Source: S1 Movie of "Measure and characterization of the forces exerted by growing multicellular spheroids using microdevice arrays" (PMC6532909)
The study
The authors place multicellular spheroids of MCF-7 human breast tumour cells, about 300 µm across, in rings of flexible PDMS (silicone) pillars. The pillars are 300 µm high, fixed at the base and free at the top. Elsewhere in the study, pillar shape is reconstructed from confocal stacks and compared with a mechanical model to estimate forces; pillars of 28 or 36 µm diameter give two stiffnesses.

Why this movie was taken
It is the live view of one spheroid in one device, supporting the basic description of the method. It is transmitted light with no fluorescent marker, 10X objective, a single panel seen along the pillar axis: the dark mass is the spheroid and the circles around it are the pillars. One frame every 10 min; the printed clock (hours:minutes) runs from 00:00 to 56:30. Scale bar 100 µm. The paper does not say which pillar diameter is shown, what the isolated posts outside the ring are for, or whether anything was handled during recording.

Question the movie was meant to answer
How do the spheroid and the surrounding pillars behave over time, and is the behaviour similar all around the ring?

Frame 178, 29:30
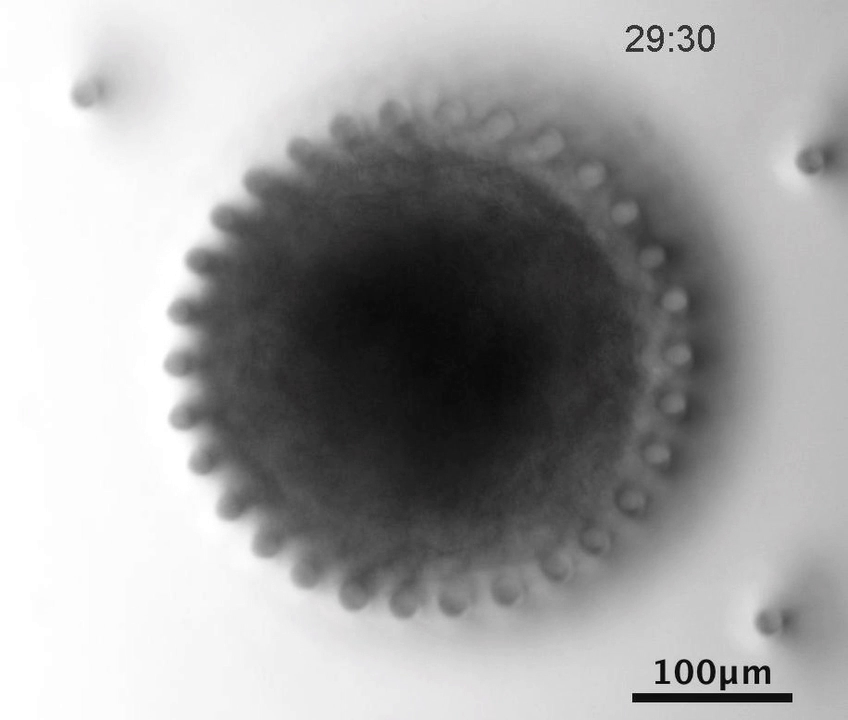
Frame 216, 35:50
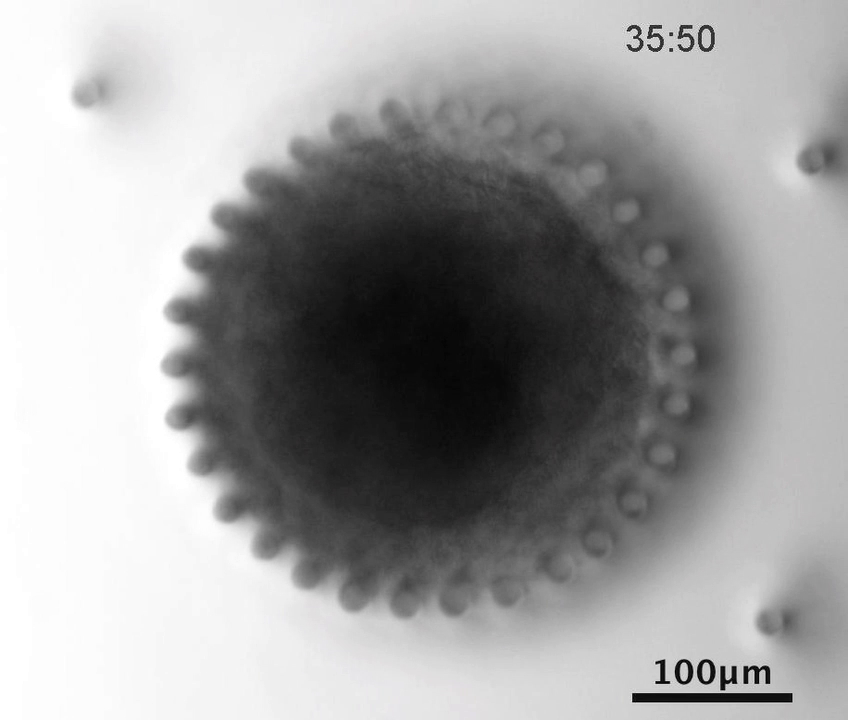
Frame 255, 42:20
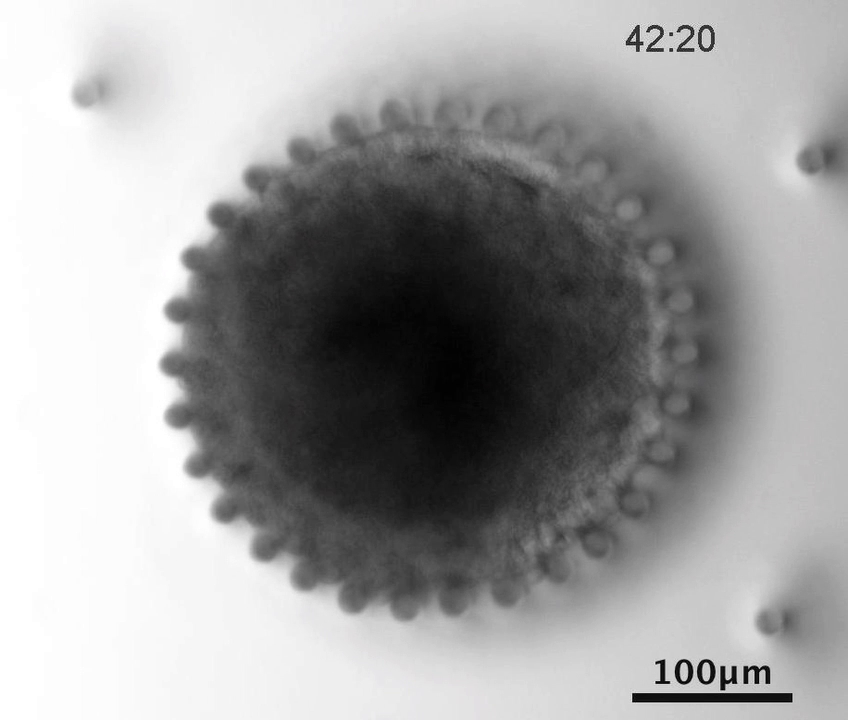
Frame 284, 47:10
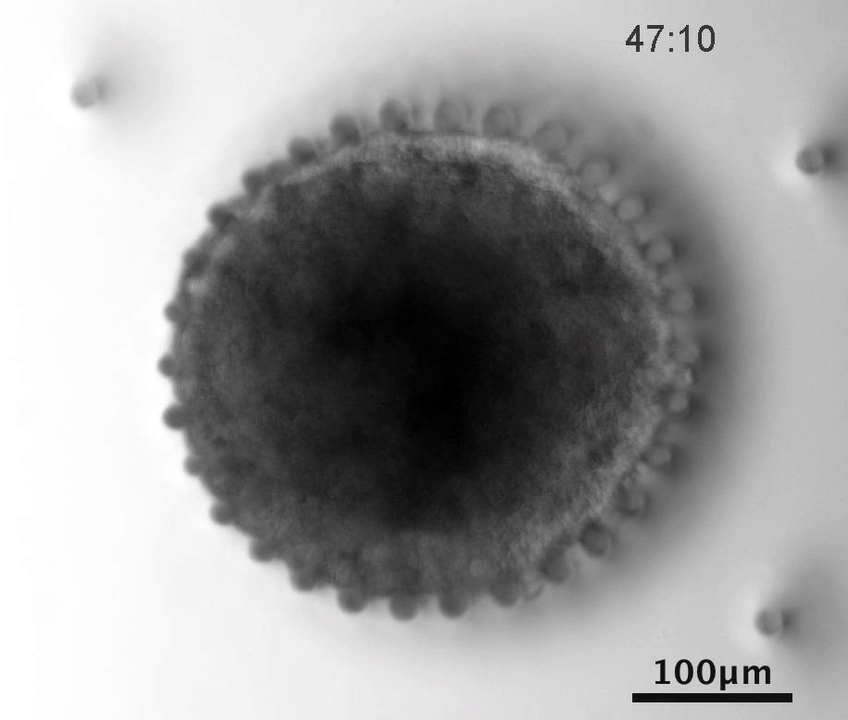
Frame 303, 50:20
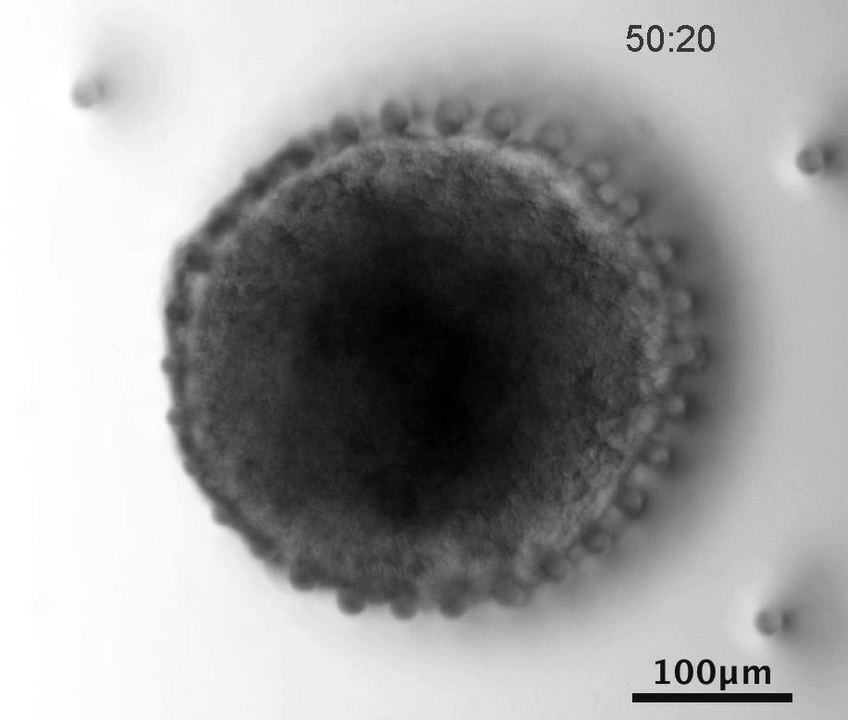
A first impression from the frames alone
Outward load builds for many hours, then falls away while the tissue is still present. Posts bend outward from about 29:30 to a peak of roughly 5-7 µm between about 44:00 and 47:30, then most return close to rest by 54:20, before the tissue is lost. The isolated posts stay still, and the empty ring gives a rest position. Simple continued growth in a fixed ring predicts a rise or plateau, not a fall. The fall overlaps with cell escape through the gaps. Three explanations are possible: escaped tissue relieves pressure, growing traction cancels the push, or the tissue itself softens or shrinks. The rise and fall are seen in the frames; the cause is inference.

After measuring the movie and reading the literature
Posts bent by a tumour ball spring back
In one movie, a growing ball of breast tumour cells bent 17 of 20 measured soft posts outward by about 3.5-7.5 µm, and at least 7 of them clearly sprang back to within about 1 µm of rest before the tissue disappeared; why they did so is not settled.

A spheroid of breast tumour cells sits in a ring of 30 flexible posts. I corrected drift on three isolated posts and followed 20 ring posts against the empty ring at the end. After frame 60 the isolated posts move relative to one another by under 0.1 µm and stay equally sharp.

What was tested and failed comes first. If tissue slipping through a gap releases its neighbouring posts, gaps should fill before posts let go. On the left this order held in 2 of 10 posts under the strict threshold, and fill time did not predict fall time. Only one spheroid exists, post stiffness is unknown, and no inhibitor or side view is available.

What is seen: 17 of 20 posts bent more than 2.5 µm. The six right posts averaged 0.5 µm at 10 h, 5.4 µm at 42.5 h and 0.9 µm at 54.3 h, with tissue still present. Five of the six lay within 0.4 µm of rest one frame before the tissue vanished, and a second tracker showed rise and fall in all six. So the return there is neither an edge artefact nor a recoil on tissue loss. 'Most return close to rest' is too wide: 7 of 17 posts were within 1 µm, while 9 of 17 still jumped 2.0-5.7 µm at tissue loss. On the left a tissue rim hides the true edge, so that count is uncertain in both directions.

What remains inference is the cause. Tissue moves outward between the left posts and comes into focus at the tips while the isolated posts stay equally sharp, so the ring as a whole is being overgrown. I give 0.4 to overgrowth or escape, 0.28 to axial exit of the whole spheroid, 0.17 to softening or internal relaxation. Active pulling by enclosing tissue is possible but has no direct support.

The paper reports rising force and outward displacement only. Its model curve rises to about 100 h, but its text warns that vertical growth will set in before saturation, and its discussion cites a pressure drop in closed capsules as a different situation. I found no report of this release in an open post ring in a limited search. The practical point is modest: in this one ring, bending measured late would understate the bending reached earlier.

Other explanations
(a) Whole spheroid moves or elongates axially out of the ring: 0.28. For: tissue enters the tip plane everywhere, the fall does not follow local gap filling, vertical growth is expected by the authors, and the spheroid leaves whole between 54:30 and 54:40 (removal by hand is inferred, not stated). Against: force applied nearer the tip should bend posts more; no side view. 
(b) Tissue softens, dies or relaxes internally: 0.17. For: relaxation of confined tumour stress is modelled elsewhere; a non-local cause fits a check. Against: left outline still expands during the fall; no direct evidence. 
(c) Optical masking explains the whole fall: 0.08. Against: 5 of 6 right posts show no jump over 0.4 µm at frame 328/329, the cap template agrees in 6 of 6, and left posts 22-23 decline between frames 270 and 290, before full coating. For: it certainly affects left edges after about 48 h, but mostly by hiding return rather than creating it. 
(d) Handling: 0.07. No position or brightness jump between frames 40 and 328; falls are not synchronous (half-fall 46.0 to 54.3 h).

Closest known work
PMC6532909 (source, opened) is nearest: same device and cells, rise reported, and its discussion says that in closed alginate capsules pressure 'drops and reaches a steady state' and peripheral cells become migratory (citing Alessandri 2013), while calling that case different. Left as new: a push-then-release course on individual posts in an open ring, in one spheroid. 
PMC3773746 (Alessandri 2013): tried, not available; known only through that sentence. 
PMC8274916 (opened, passages): closed capsules, pressure after confluence; no open gaps or posts. 
PMC10177551 (opened, passages): ring of pillars fixed at both ends; MCF7 aggregates stay inside the cage and another cell type passes through gaps; contractility measured, no release time course in the passages read. 
PMC8726498 (opened, passages): model of stress relaxation in confined tumours; no posts. 
PMC3848935 (opened, abstract passage): confined spheroids relax on removal from PDMS devices; no force time course in what I read. 
PMC5607343 (opened, passages): internal stress rises 24-60 h; no fall. 
The authors' earlier pillar paper (ref 14) was not found in the open collection and may show the same.

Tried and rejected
Local gap filling as trigger, post by post: 2 of 10 in the required order, no positive correlation. Rim-texture onset versus peak time: rho -0.02. Peak size versus peak time: rho 0.00. Drift or focus: excluded after frame 60. Splices during the fall: none. Masking as whole cause: rejected for the right posts. Dark-disc centroids inside the left rim: too noisy, pictures only. First 6 h (+2.5 µm on the right): confounded by about 12 µm drift, not interpreted. My first report placed left decline and gap filling 'in the same window' as support; a check does not bear this out post by post.

